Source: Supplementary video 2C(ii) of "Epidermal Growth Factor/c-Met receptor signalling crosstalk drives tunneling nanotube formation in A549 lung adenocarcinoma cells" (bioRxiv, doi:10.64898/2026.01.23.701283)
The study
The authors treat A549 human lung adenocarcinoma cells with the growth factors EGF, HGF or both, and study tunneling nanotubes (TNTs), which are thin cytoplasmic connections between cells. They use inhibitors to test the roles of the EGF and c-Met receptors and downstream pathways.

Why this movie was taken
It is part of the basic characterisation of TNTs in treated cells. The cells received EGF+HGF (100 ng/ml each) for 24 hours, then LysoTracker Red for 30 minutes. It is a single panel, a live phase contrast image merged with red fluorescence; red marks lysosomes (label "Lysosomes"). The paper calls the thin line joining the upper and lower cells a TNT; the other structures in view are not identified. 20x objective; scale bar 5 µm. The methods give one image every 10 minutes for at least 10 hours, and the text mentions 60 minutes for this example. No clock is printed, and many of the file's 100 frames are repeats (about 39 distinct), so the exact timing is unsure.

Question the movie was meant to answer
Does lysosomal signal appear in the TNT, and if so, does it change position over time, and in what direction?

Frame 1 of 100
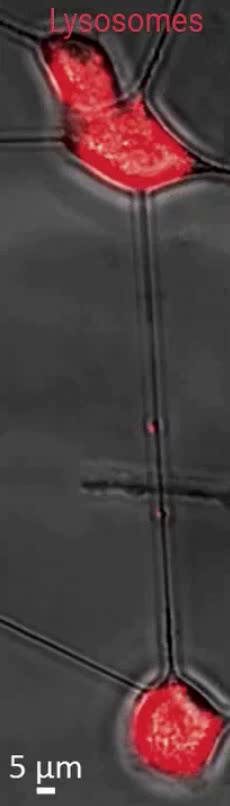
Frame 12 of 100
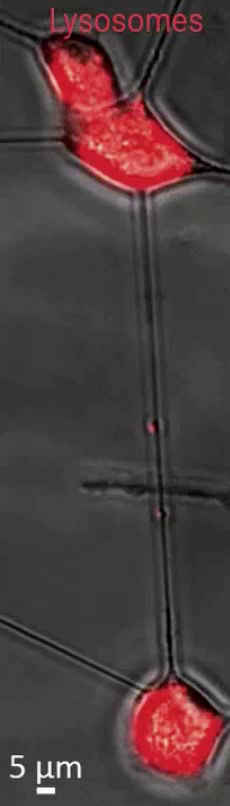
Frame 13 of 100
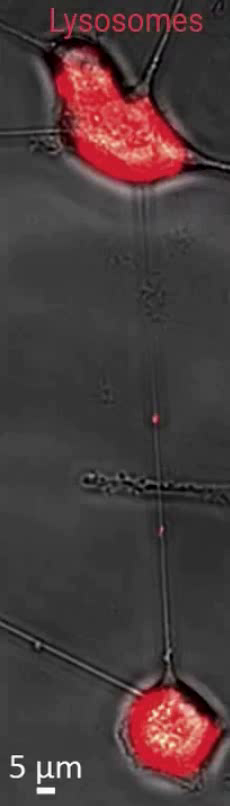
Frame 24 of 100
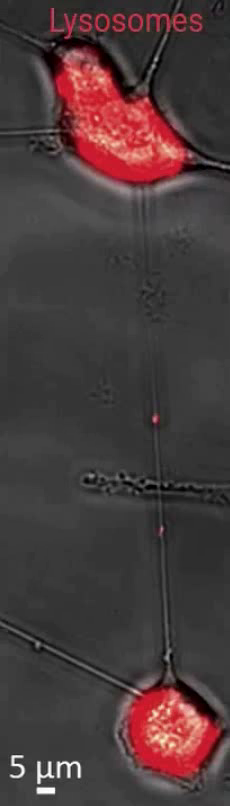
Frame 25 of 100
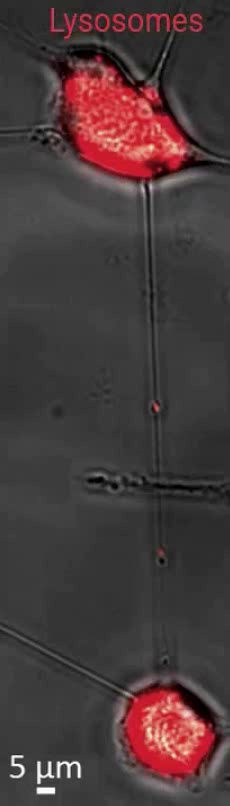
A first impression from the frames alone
The acidic organelles separate by a nearly constant proportion per time point, as if speed grows with distance from a divergence point near mid-tube. Seen: the gap runs about 24, 31, 40, 52 and 71 µm at frames 1, 13, 25, 37 and 49, a ratio of about 1.3 each time (1.37 at the last). Splitting each separation between the puncta puts the zero-velocity point a little past mid-tube toward the lower cell, and it stays roughly fixed. Extending the rule to frame 61 puts the upper punctum close to where it is seen and the lower one at about the lower cell's edge, where it is no longer visible. The third bead near the lower cell (frame 25) would also leave the tube by frame 37, and it is gone then. The notes treated the step lengths as irregular or accelerating motor runs, but one linear velocity field describes both organelles. Inference: either tube contents are drawn into both cells while the wall or core extends throughout, or microtubule polarity is graded so that opposing motors balance near the middle and bias grows toward each cell. Tube length changes by only about 7%, so passive whole-tube stretching is too small. Limits: two particles, five or six time points, a fitted centre, and later beads that do not follow the rule.

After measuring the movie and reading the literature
Two nanotube lysosomes part from mid-tube, accelerating
Two lysosomes in one cell-to-cell nanotube moved apart by about 30% more every ten minutes, each towards its nearer cell, and a second tube in the paper shows a similar parting; but a fixed rule linking speed to position fails later in the same movie, and in another tube cargo crosses the middle.

What is missing comes first. No test of cause can be run on these files, the origin of each lysosome is unknown, and the only other movie speaks against a general rule: there cargo goes one way and passes mid-tube.

Two acidic organelles (2 of 2 red puncta, one tube) sit between two A549 cells. Over five time points they part from near mid-tube, each heading for its nearer cell, and speed up. The gap grows 24.2, 31.7, 41.3, 53.9, 72.7 µm: ratios 1.31, 1.30, 1.31, 1.35. Stage drift would move both the same way, and the tube lengthens by only 8-10%. The published figure times frames 37-97 at 10-minute steps; earlier spacing is inferred.

So the first reader's numbers hold. The law drawn from them holds less well. Smooth quadratics fit about as well as exponentials, and the two tracks fitted separately disagree about rate and centre. The third bead offered as support does not leave the tube: it moves about 4 px and a dot persists at the cell base. After frame 61 the upper body more than doubles its step, and an unlabelled bead travels down where the rule says it should rise. Counting these, 2 of 4 bodies fit, and only up to frame 61. A fixed profile, such as a frozen gradient of microtubule polarity, is unlikely; a shifting divide, or a bead that is not cargo, remains possible.

The best independent check is in the supplement. In an HGF-treated tube, 7 of 7 linked puncta (19 of 19 steps) move away from a zone near mid-tube. In the lower half speed rises with distance at 0.195 per 10 min (R 0.96), near the main movie's 0.275; in the upper half it does not rise at all. Positions were read by eye and central puncta could not all be linked. Parting repeats in this one tube; proportionality only in half of it.

Both tubes were chosen to show two-way transfer, which the authors find in 1-4% of tubes; one-way transfer is commoner. Selection could therefore produce outward pairs. The paper's passages and figures read report two-way transfer and mean speeds, not a divide or velocity profile. The nearest work shows microtubules of opposite polarity in A549 nanotubes, which makes each cell drawing its own half plausible. Slow nm/s means also occur for motor-dependent mitochondria, so slowness does not prove flow.

My view: the parting is seen; a shared process is slightly favoured over separate runs; the mechanism is open. Fast imaging of many cargoes with donor cells in different colours, bleach marks and motor inhibition would decide.

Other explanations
1. Independent cargo runs that happen to accelerate outward, shown because the tubes were picked for two-way transfer (about 40%). For: quadratics fit the tracks; separate fits disagree (upper 1.26 at 465 px; lower 1.44 at 480, or 1.24 at 437 without its last point); late bead goes the other way; cargo crosses the middle in 2C(i). Against: near-constant ratio; 7 of 7 ordered in the HGF tube.
2. Fixed microtubule-polarity gradient (about 5-10%). For: TNTs with microtubules of both polarities, including A549. Against: y 350-430 carries upward motion at frames 1-61 and downward at 73-97; the centre would shift by about 100 px.
3. Whole-tube stretching (<3%): length +8-10% while the gap triples.
4. Drift, focus or unequal intervals (<5%): drift moves both the same way; Fig. 2C labels frames 37, 49, 61, 73, 85, 97 as 0-50 min. Equal spacing of frames 1-25 is inferred.
5. The late bead is a membrane swelling, not cargo: not excluded; it carries no red.

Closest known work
Nearest: PMC13232226 (opened, passages read). Same: TNTs, A549 among the cells, bidirectional lysosome transport, microtubules of both polarities, EB1 comets both ways. Differs: passages read give no divergence point or speed-position relation; velocities called consistent with microtubule transport. Left as new: only the ordered parting from mid-tube with near-proportional early growth of the gap.
PMC6341166 (passages read): bundled TNTs from opposite cells proposed to carry cargo in opposite directions; mitochondria 0.05 µm/s. Differs: neuronal cells, no ordering by position.
PMC5833423 (passages read): mitochondria in nanotubes at 17.5 nm/s, slowed by nocodazole or KIF5B loss, so nm/s means do not exclude motors. Differs: saltatory, no divergence.
PMC10427768 (passages read): same A549/HGF system, one- and two-way vesicle transfer; no velocity profile found.
PMC5544698 (passages read): bulk movement in growing axons, velocity depends on distance from the growth cone. Differs: one end advancing.
PMC6334941 (passages read): theory of particle mobility in membrane tubes; no divergent flow.

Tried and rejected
Fixed linear field as a property of the tube: contradicted by the late bead, the upper body after frame 61 and the stationary base bead. Passive whole-tube stretch: too small. Third bead as support: wrong. Exponential versus quadratic per track: not separable. Phase-to-red offset as instantaneous velocity: inconsistent by eye, not used. A divide in all tubes: contradicted by one-way cargo passing mid-tube in 2C(i).

